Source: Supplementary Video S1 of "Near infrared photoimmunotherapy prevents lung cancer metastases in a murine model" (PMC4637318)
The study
The authors test a light-activated treatment in which an antibody carrying a photosensitizer dye (IR700) binds target cells, which are then exposed to near-infrared (NIR) light of about 690 nm. They use cultured cells, 3D spheroids and a mouse lung metastasis model. Here the antibody is trastuzumab, which binds HER2 (conjugate: tra-IR700).

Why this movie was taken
It is part of the basic description of the treatment in 2D culture. It shows mouse 3T3 fibroblasts engineered to express human HER2, luciferase and GFP (3T3/HER2-luc-GFP), incubated with tra-IR700 (6 h at 10 µg/mL in the methods), then given NIR light (2 J/cm2). Single panel, greyscale transmitted light (DIC); no fluorescence is shown. A companion movie shows propidium iodide, a dead-cell stain. Flashing light in the movie, where visible, is the NIR irradiation. Total observation 25 min in 300 frames, so about 5 s apart (interval inferred). No printed clock or scale bar.

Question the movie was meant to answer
Does the appearance of a tra-IR700-treated cell change after NIR light, and if so how and when?

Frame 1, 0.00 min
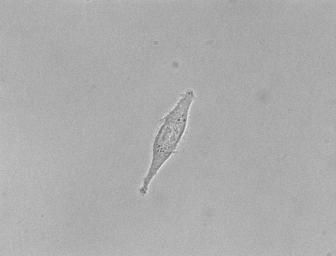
A single HER2-expressing 3T3 fibroblast is attached and spread, and it looks intact before any visible effect of light. Its long spindle body, drawn out between two narrow ends, implies that adhesions at the tips and a tensioned actin cytoskeleton are holding it stretched against the dish; the fine spikes along its flanks are probably filopodia or retraction fibres. The nucleus most likely occupies the wide middle, with small dark granules, probably lysosomes, endosomes or lipid droplets, clustered on either side of it. The margin is smooth and continuous, with no blebs or swelling, so the cell appears to be controlling its volume. That control depends on a plasma membrane that is nearly impermeable to ions and on pumps that keep sodium out, preventing water from following.

The treatment targets that membrane. Trastuzumab should have carried IR700 to HER2 on the surface, although after 6 h some conjugate has probably been internalised; neither pool is visible in transmitted light. In other work, NIR excitation of bound IR700 damages the membrane, through photochemical change of the dye-antibody complex, reactive oxygen species, or both. If the barrier fails here, water entry should make the cell swell and bleb within minutes, whereas apoptosis would typically shrink it more slowly.

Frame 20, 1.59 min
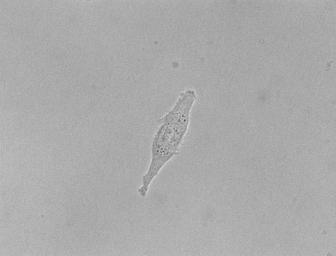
The fibroblast receives its NIR dose and then begins to take on water. The irradiation flash whites out the field from about 0.33 to 0.50 min. Before it, the cell's contrast is constant; in the first view after it, about 0.6 min, the cytoplasm is already about a tenth paler, and it keeps fading. Paling is expected if incoming water dilutes cytoplasmic proteins and lowers their refractive index, and the granules and probable nuclear outline stand out more against it. The tapering ends broaden from the same time: the upper one becomes blunt, and the lower tail thickens and grows a small shoulder near its tip, while cell length hardly changes and no clear bleb has formed.

A leak of ions through light-damaged membrane, beyond what the pumps can correct, would explain this. The close timing supports that link, although one cell without a light-only control cannot prove it. A small focus jump at the flash could add to the first drop in contrast, but not to the continued broadening. Granules still shift relative to one another, so the cell interior remains mobile. Persistent adhesion without retraction argues against contraction so far.

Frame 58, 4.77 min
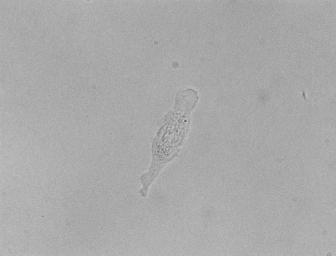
The fibroblast is now swelling and blebbing, which makes ordinary edge spreading a poor explanation for its earlier broadening. Its upper end rounds up from about 2.3 min and inflates into a clear, dome-like bleb, set off from the granular body by a slight neck by 4.8 min. The shoulder on the lower tail also grows into a smaller lobe. The upper bleb has no visible granules, so it probably holds dilute cytosol pushed out where membrane has come away from a weakened actin cortex. In other 3T3/HER2 cells given this treatment, damage likewise starts near the two ends, perhaps because membrane tension is highest there (PMC5732807).

Growth is steady, without visible retraction; in other cells, actomyosin-driven blebs are pulled back over one to two minutes (PMC4632591). This favours osmotic water entry through a leaky membrane. The cytoplasm fades further while its granules and nearby stationary specks stay distinct, so dilution, or perhaps protein loss, explains this better than focus drift. The lower tip stays anchored, whereas the upper tip has lost its point to the bleb, and the fine spikes along the flanks fade from view. Granules shift less than before, as if the interior is seizing up. Whether the membrane has ruptured cannot be judged here.

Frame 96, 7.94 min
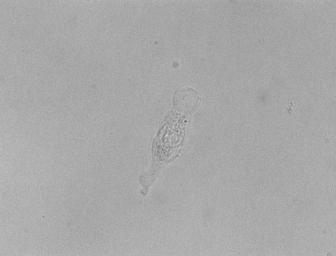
The fibroblast keeps swelling, but more slowly, and its interior stops moving. The upper bleb goes from a dome to a nearly round balloon about a fifth wider, as expected when internal pressure stretches membrane that has little cortex to shape it. The lobe on the lower tail also rounds up and one flank of the body bulges slightly, so water entry is probably cell-wide, with bulges where the cortex or its membrane attachment is weakest. Neither bulge retracts, strengthening the case against ordinary contractile blebbing.

By about 6.4 min the perinuclear granules hold fixed positions, having shifted visibly relative to one another in the first minutes. Motor-driven transport has probably stopped, perhaps through ATP loss or calcium entry, and the granules may be trapped in a collapsed or cross-linked scaffold. The bleb's outline and the tail's edges fade while the granules stay sharp, as further dilution or protein escape would cause; transmitted light cannot separate these. An inner contour stays where the bleb's edge lay at about 5–6 min while the outer outline moves beyond it. It could be leftover cortex, the old attached edge beneath an overhanging balloon, or an optical residue. The lower tip stays anchored.

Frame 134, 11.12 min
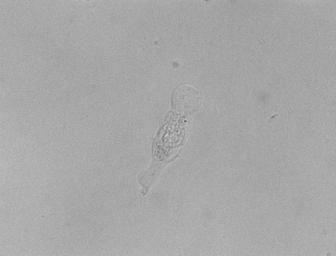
The fibroblast is still taking on water, but slowly, and nearly all further growth is now in its upper bleb. That bleb widens by roughly a tenth over these three minutes and stays nearly spherical, so its membrane still holds a shape under slight pressure; no sudden collapse marks a rupture. The lobe on the lower tail enlarges only slightly, and the tail shaft and the body keep their widths. The cortex or adhesions may still restrain those regions, so that fluid goes where the membrane yields most easily. Along the lower flank, a smooth edge continues to stand clear of the granules, perhaps membrane lifted off the cortex.

The granules do not spill into the bleb, and a dark one beside its neck keeps its place, suggesting that a cytoskeletal mesh still holds organelles around the nucleus. The slowing could mean that the osmotic drive is running down as solutes and proteins leak out, or that stretched membrane is resisting further expansion. The bleb's inner contour keeps its position while the outer outline moves farther from it, which fits a structure left behind by an expanding membrane.

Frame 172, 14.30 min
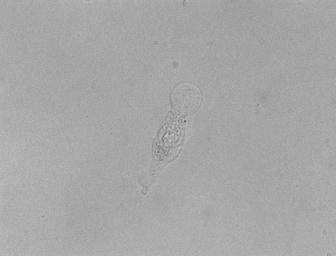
The fibroblast remains in slow swelling without a visible burst, and the growth is almost confined to its upper bleb. The bleb widens by about 6%, roughly a fifth more volume if it is spherical, and closes into a nearly complete circle, as expected when pressure rounds a membrane with little cortical support. It neither wrinkles nor collapses, so its membrane remains continuous at this resolution, although molecular-scale holes could still be leaking ions or proteins.

The lower tail barely changes in size or contrast: its shaft and lobe were already close to the medium optically and stay so, while the small tip holds its place. Most of the dilution or protein loss that paled the cytoplasm had therefore probably occurred before this interval. A few fine granules remain fixed in the shaft. An oval contour, probably the nuclear envelope, persists among the perinuclear granules, but nuclear swelling cannot be established. The granules keep their positions, so some internal scaffold probably still holds them.

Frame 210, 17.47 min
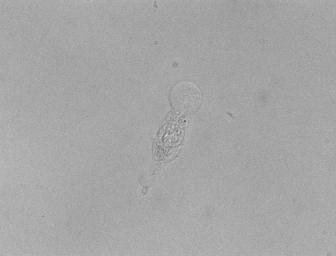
The fibroblast goes on swelling through its upper bleb, more slowly than before. The bleb widens by about 4% over these three minutes, against about 6% in the previous interval; if it is spherical, that is still roughly an eighth more volume. It stays round, neither bursting nor shrinking back, so the cell is decelerating toward a limit rather than standing at one. A leak large enough for proteins would slow swelling by removing the trapped solutes that draw water in; stretched membrane resisting further expansion could also do so. Without a dead-cell stain in this movie, these remain guesses.

The lower tail loses only a trace of contrast, too little to separate further dilution from focus, and it does not widen. Its tip does not retract, and the perinuclear granules and probable nuclear outline barely move. The lack of any volume recovery suggests that the cell's pumps and contractile cortex are no longer able to restore its shape.

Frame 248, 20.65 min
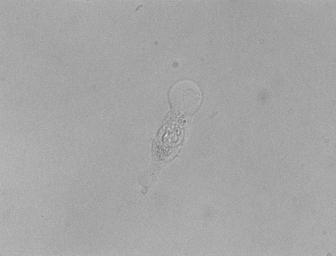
The fibroblast is still swelling slowly through its upper bleb, which widens by nearly 4% in these three minutes and neither bursts nor retracts. A steady, decelerating rise fits an osmotic drive that is running down without yet being spent, although growing resistance from stretched membrane remains possible. Growth is lopsided: the bleb bulges away from the body and toward one side, while its opposite side hardly moves, so part of its wall is probably more firmly held.

The tail's shaft, lobe and tip fade slightly while the bleb's outline sharpens. A slow shift of focus toward the taller bleb would do both, so this fading is weak evidence for further protein loss. The perinuclear granules keep nearly the same arrangement, as they have since about 6.4 min. In healthy fibroblasts, many organelles would move along microtubules over this time, so their stillness suggests that motor transport has stopped, perhaps through ATP loss, and that a residual or cross-linked scaffold holds them. The cell is probably dying by a necrotic route, but these images alone cannot confirm death.

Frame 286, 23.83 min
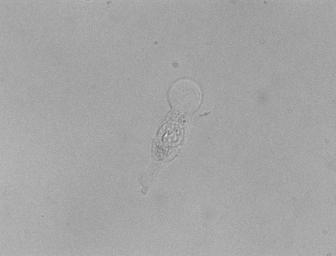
The fibroblast stays close to its swelling limit and shows no recovery. The upper bleb gains at most a few percent in width and pushes outward very slightly, so any remaining net water entry is slow. Its outline stays round and continuous, with no visible burst, although this does not exclude molecular-scale leaks. The lower tip still holds its place, and the tail remains almost as pale as the medium.

The granules keep their general arrangement around the probable nucleus, whose oval outline is a little easier to follow. Some granules near the bleb's neck lose contrast, perhaps from a slight focus change or from organelle swelling. The short rod beside the neck turns and shifts independently, so it is probably a drifting particle rather than a new protrusion. Persistent swelling without shrinkage or fragmentation still favours a necrotic route over classical apoptosis, but loss of membrane integrity is inferred.

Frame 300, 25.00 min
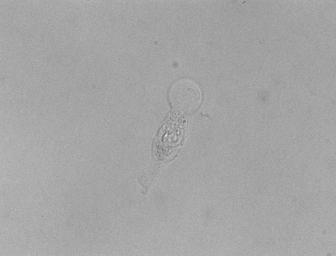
The fibroblast ends the movie swollen and close to a standstill. Over this last minute the upper bleb keeps almost the same width and its round outline, the lower tip stays in place, and the granules hold their arrangement around the probable nucleus. The slight changes in granule and tail contrast come and go, so they probably reflect focus. With almost no measurable net water movement, the cell has probably come near osmotic balance across a leaky membrane, or stretched membrane is resisting further expansion. The short, kinked rod beside the neck is not part of the cell's response; it drifted in from the open medium over the preceding twenty minutes.

Overall, the cell paled and broadened straight after the flash at about 0.3–0.5 min, blebbed within about four minutes of it, lost internal movement by about 6.4, and then swelled ever more slowly through its largest bleb, nearing a limit only after about 21 min, without recovering. That course fits necrotic membrane failure following NIR light. The timing supports the link, but proof that light was the cause and that the cell died would need an untreated control and a dead-cell stain, which this movie lacks.

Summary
A fibroblast keeps its volume by pumping out sodium across a nearly impermeable membrane, while its actin cortex and adhesions hold its shape. In this treatment, light-activated IR700 on HER2 is expected to damage that membrane, letting ions and water in. The cell began as a stable, tapered spindle, and the NIR flash came at about 0.33–0.50 min. In the first view after it, the cytoplasm was already paler, as dilution would cause, and the ends then broadened. The upper end was rounding by about 2.3 min and was a clear bleb by 4.8 min, with a smaller lobe on the lower tail. The perinuclear granules, mobile at first, were locked in place by about 6.4 min. Most fading and most widening of the body and tail were over by about 8 min. After that the upper bleb alone kept growing appreciably, to nearly half again its 4.8-min width by 14.3 min. Its growth then slowed to about 4% per three minutes until about 21 min, and to almost nothing at the end. It neither burst nor retracted visibly. Osmotic swelling through a leaky membrane best explains this course, probably leading to necrotic death.

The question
Yes, the cell's appearance changes, and it does so straight after the light: paling within seconds of the flash, broadening within about a minute, blebbing within about four, and slowing bleb growth for the next twenty, without recovery. The frames just before and after the flash (up to 0.25 min, then 0.59 min) show the onset, 4.77 min the bleb, 7.94–20.65 min the decelerating growth, and 25.00 min the swollen end state. The movie answers "how" and "when" clearly for this one cell. Without an untreated or light-only control, it cannot prove that NIR caused the change, although the cell was steady in the short baseline before the flash. Nor can it confirm death. In the companion movie, a different treated cell, propidium iodide rises in the nucleus from about 1.5–2 min and becomes intense by about 8 min, so membrane leakage on this time scale is plausible here.

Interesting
1. The largest bleb forms at one end of the spindle, with only a small lobe on the opposite tail. In other 3T3/HER2 cells, bleb and rupture sites cluster at the periphery although the conjugate is evenly spread, perhaps because tension is higher and the cytoskeleton weaker there (PMC5732807). Why one end dominates here is a guess. Imaging labelled actin, membrane tension and IR700 before irradiation, across many cells, would show which predicts the main bleb.

2. Swelling decelerates smoothly without a visible burst, whereas 3T3/HER2 cells in other work ruptured within minutes (PMC5732807). Protein-sized leaks may dissipate the osmotic drive, or stretched membrane may resist. In the companion cell, one end lobe abruptly begins losing its propidium signal at about 10 min while the nucleus stays bright, suggesting a local breach. Following GFP loss, dextrans of different sizes and volume, with external osmolyte added, would separate these.

3. Granules stop moving by about 6.4 min, before swelling ends, and stay out of the bleb, while the lower tip remains anchored. A residual or cross-linked scaffold may outlast the cortex, with organelle transport stopped. The arrest is clear, its mechanism uncertain. Tracking organelles alongside ATP, calcium, actin and microtubule reporters, with cytoskeletal drugs, would test it.

